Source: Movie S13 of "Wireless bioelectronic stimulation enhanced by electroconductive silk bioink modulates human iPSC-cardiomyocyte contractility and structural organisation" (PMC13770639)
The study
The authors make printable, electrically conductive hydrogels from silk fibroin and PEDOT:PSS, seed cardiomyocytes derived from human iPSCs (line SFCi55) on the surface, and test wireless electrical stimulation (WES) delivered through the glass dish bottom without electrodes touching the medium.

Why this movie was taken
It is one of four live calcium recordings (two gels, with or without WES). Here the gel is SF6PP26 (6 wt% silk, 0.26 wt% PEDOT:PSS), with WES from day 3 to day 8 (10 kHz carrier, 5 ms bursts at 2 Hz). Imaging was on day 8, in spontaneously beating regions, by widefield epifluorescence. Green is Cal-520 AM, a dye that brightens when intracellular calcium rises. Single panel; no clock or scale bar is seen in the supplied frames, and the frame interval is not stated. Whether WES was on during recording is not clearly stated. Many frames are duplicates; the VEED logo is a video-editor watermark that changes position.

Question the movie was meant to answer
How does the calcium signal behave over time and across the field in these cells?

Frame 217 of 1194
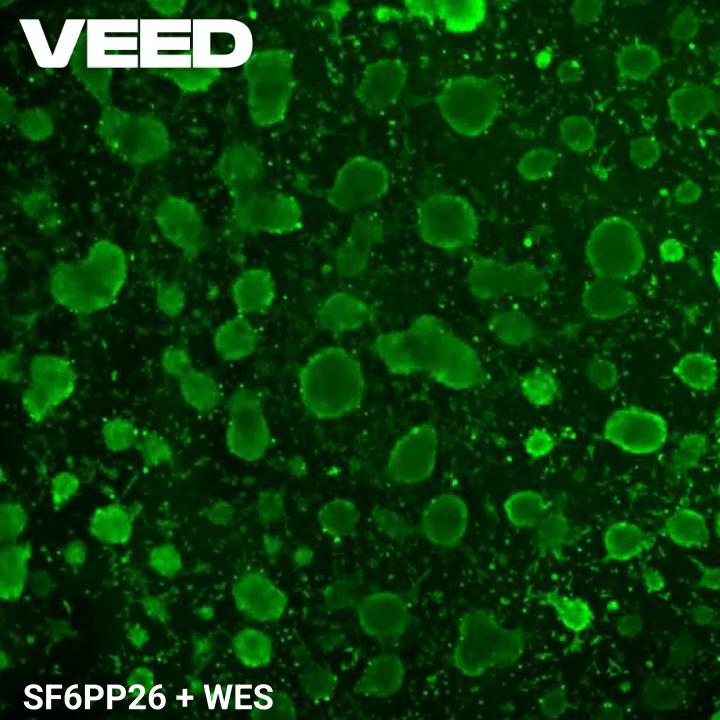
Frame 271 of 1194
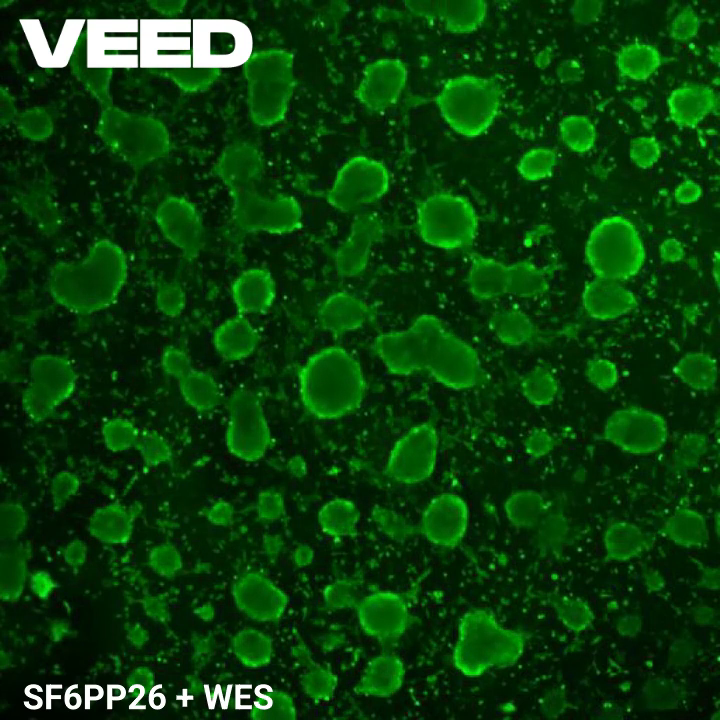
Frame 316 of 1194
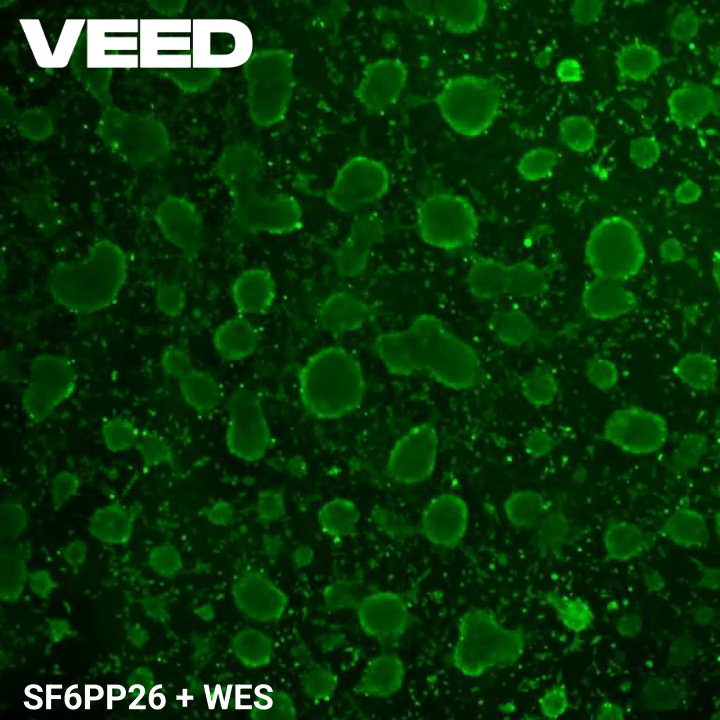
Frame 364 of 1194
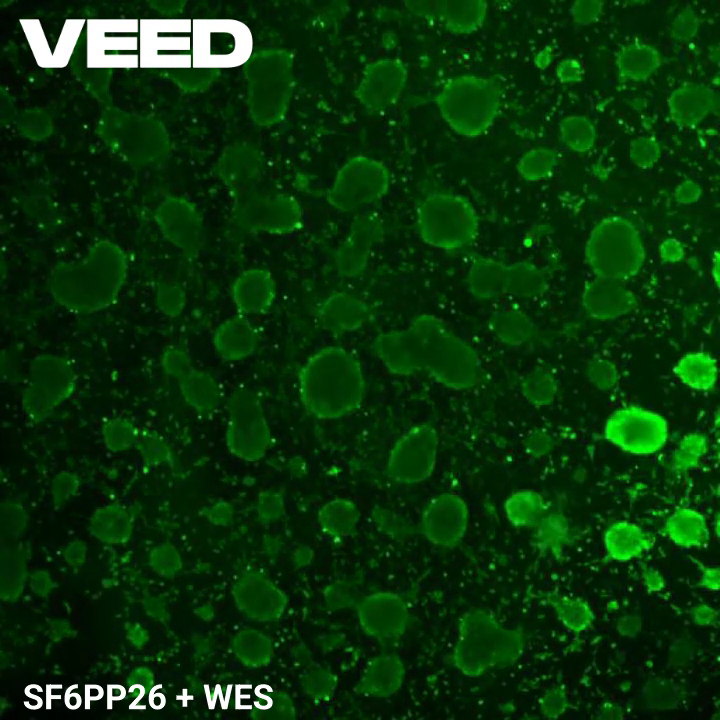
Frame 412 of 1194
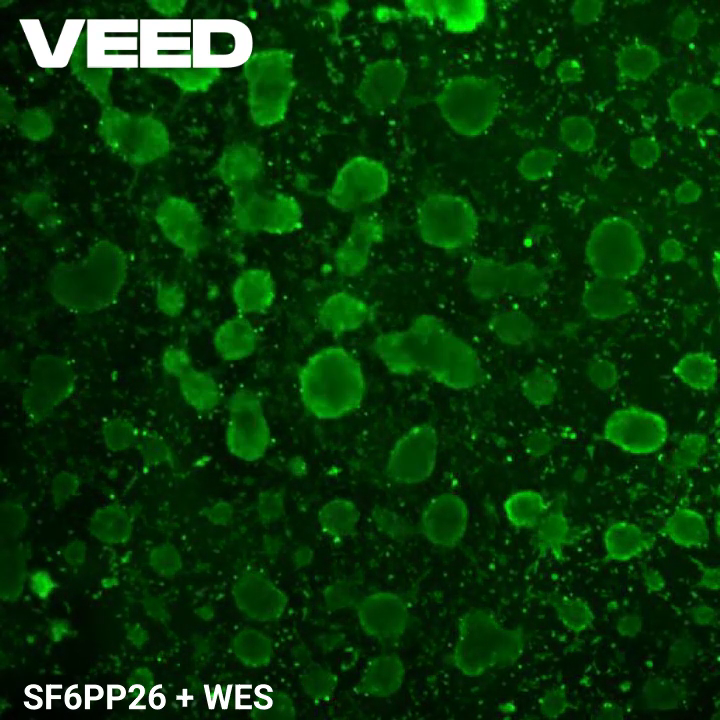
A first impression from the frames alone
The oval group's beat intervals vary with when the majority fires, as in modulated parasystole. Seen: the group fires near 159, 342, 568, 751, 932 and 1172, giving intervals of 183, 226, 183, 181 and 240 frames. Free drift would give roughly constant intervals. Instead they fall into short (181-183) and long (226, 240) values. A majority beat about 31 or 61 frames after a group beat goes with a 183-frame interval. One at about 75 or 107 frames goes with 226 and 240. A cycle with majority beats at about 2 and 146 frames returns to 181. Established: in modulated parasystole, a partly protected pacemaker is delayed by earlier or mid-cycle subthreshold input and advanced by late input. Inference: a link too weak to capture the group may still shift its phase, so 'drift' and 'weak link' could both be true. There are only five cycles.

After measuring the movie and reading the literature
Uneven beats fit changing start sites, modulation unproven
A small group of heart-cell clumps beats at uneven intervals, and its two long pauses both end with a changed firing order inside the group, but five filmed intervals are too few to show that the larger neighbouring network sets the timing.

The film shows clumps of human iPSC-derived cardiomyocytes on a conductive silk gel. Most fire together, while a small set at the lower right keeps its own rhythm. The first reader saw short and long intervals in this set and proposed modulated parasystole: majority beats too weak to capture the group still shift its next beat.

What was needed to support this came out null or could not be run. No link was cut or blocked, and there are only five filmed intervals. A phase regression is no better than surrogate majority trains (p=0.18; p=0.38 with a sixth, estimated cycle). The most favourable delay window gives 51 frames, but surrogates do as well about half the time (p=0.48). Eight separately firing sites pooled show nothing (p=0.70). These are weak nulls: a simulated 15% effect was found only about a third of the time.

The timing itself is real. Six clumps share intervals of 182, 226, 184, 180 and 241 frames, well beyond the 2-3 frame limit set by duplicated frames. But unequal intervals are common here: eight sites vary by 5-24% and the majority by 15%, and three other calcium movies by a median of 10-12% without a dominant network. The film also opens during the decay of an earlier group beat. That estimated cycle lasted about 193 frames with a majority beat at about 117, while a beat at 108 went with 240. A steep switch, known from human iPSC-cardiomyocyte spheroids at 0.38-0.71 of the cycle, could still allow both.

The pixels add something the first reader missed. In 4 of 6 beats the upper clump follows the lower-right clump by about 2 frames; in 2 of 6, exactly those ending the two long intervals, it does not. At 1172 it clearly leads; at 567 the two are near-simultaneous. So the starting pattern changed in both late beats. The match has a 1 in 10 chance probability. Against a general rule, the majority also changes its firing order, without longer intervals, and the unfilmed beat was probably upper-clump-first after an unknown interval. That the upper clump is a pacemaker is inferred.

The source text I read reports coordination and propagation delays, not subgroup dynamics. Figure 7F could not be opened. The nearest papers opened are PMC12900431 (phase resetting) and PMC4452796 (changing initiation sites with unstable intervals). Only this single small instance is new. A long whole-dish recording, scoring start site and majority phase for each beat, would decide.

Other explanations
1. Modulation by the majority (about 20%, possibly together with a start-site change). For: 2 of 2 long intervals contain a majority beat at 75-108 frames and the short filmed ones do not. Against: phase regression R2 0.86, p=0.18 (5 filmed cycles) and R2 0.54, p=0.38 (6 cycles); searching for the best delay window finds 51 frames, p=0.48, and 49 frames, p=0.41; pooling 8 sites R2 0.02, p=0.70. The estimated cycle with a beat at 117 gave 193, while 108 gave 240; this counts against a smooth rule, not a steep jump. A beat at 145 of 180 gave no clear advance. Power was 0.35 for a simulated sinusoidal 15% effect, so modulation is not excluded.
2. Intrinsic irregularity, with the order change by chance (about 20%). For: similar CVs elsewhere, and the majority shows no matching relation. Against: 5 of 5 filmed intervals sort by order.
3. Modulation by another neighbour (about 5%). The mid pair (525,510) fires about once per group beat at lags -9, +24, +17, +14, +28, +20, so a loose link is possible; 0 of 6 candidates tested explains the intervals (p 0.27-0.60).
4. Timing set by 2 Hz stimulation (under 5%). Best common period p=0.07 at 11.4 frames; locking at 15 frames is 0.48. Valid only if playback is 30 fps in real time, which is not known. One unrelated small site scored 0.91-0.98 at 15.1 and 30.2 frames, uncorrected for multiple looks.
5. Display or splice artefact (under 2%): other sites keep different rhythms through the same frames, and no repeated frame falls on the group upstrokes.

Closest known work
Nearest, opened: PMC12900431, phase response curves of hiPSC-cardiomyocyte spheroids and a modulated parasystole model. Same: mechanism and cell type; early stimuli have no effect or prolong, late ones shorten, discontinuity at 0.38-0.71 of the cycle. Differs: controlled optogenetic pulses over an hour or more, against five filmed uncontrolled cycles.
Opened: PMC4452796, neonatal rat cardiomyocyte monolayers in which initiation sites change within 30 s and intervals are more variable on PDMS. Same: changing start site with unstable intervals. Differs: species, continuous monolayer, substrate.
Not opened, search openings only: PMC8178324, intervals of cardiomyocyte clusters; PMC12477673, intermittent coupling of implanted hiPSC-cardiomyocyte tissue, Cal-520.
What is left as new: only that one such group, on this gel, shows 2 of 2 long intervals ending with a changed firing order.

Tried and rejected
Phase regression against surrogate majority trains: p=0.18 and 0.38. Best delay-window search: p=0.48 and 0.41. Pooled 8 sites: p=0.70; among the sites tested singly only 'left' (4 intervals) reached p=0.045, as expected from eight looks. Six other modulators: none. 2 Hz timing grid: not significant for the group. Calcium steps in the group at majority beats: uninformative, since the group's own decay dominates. Order-interval relation in the majority: not found. Matching pair of groups in S10-S12: none.

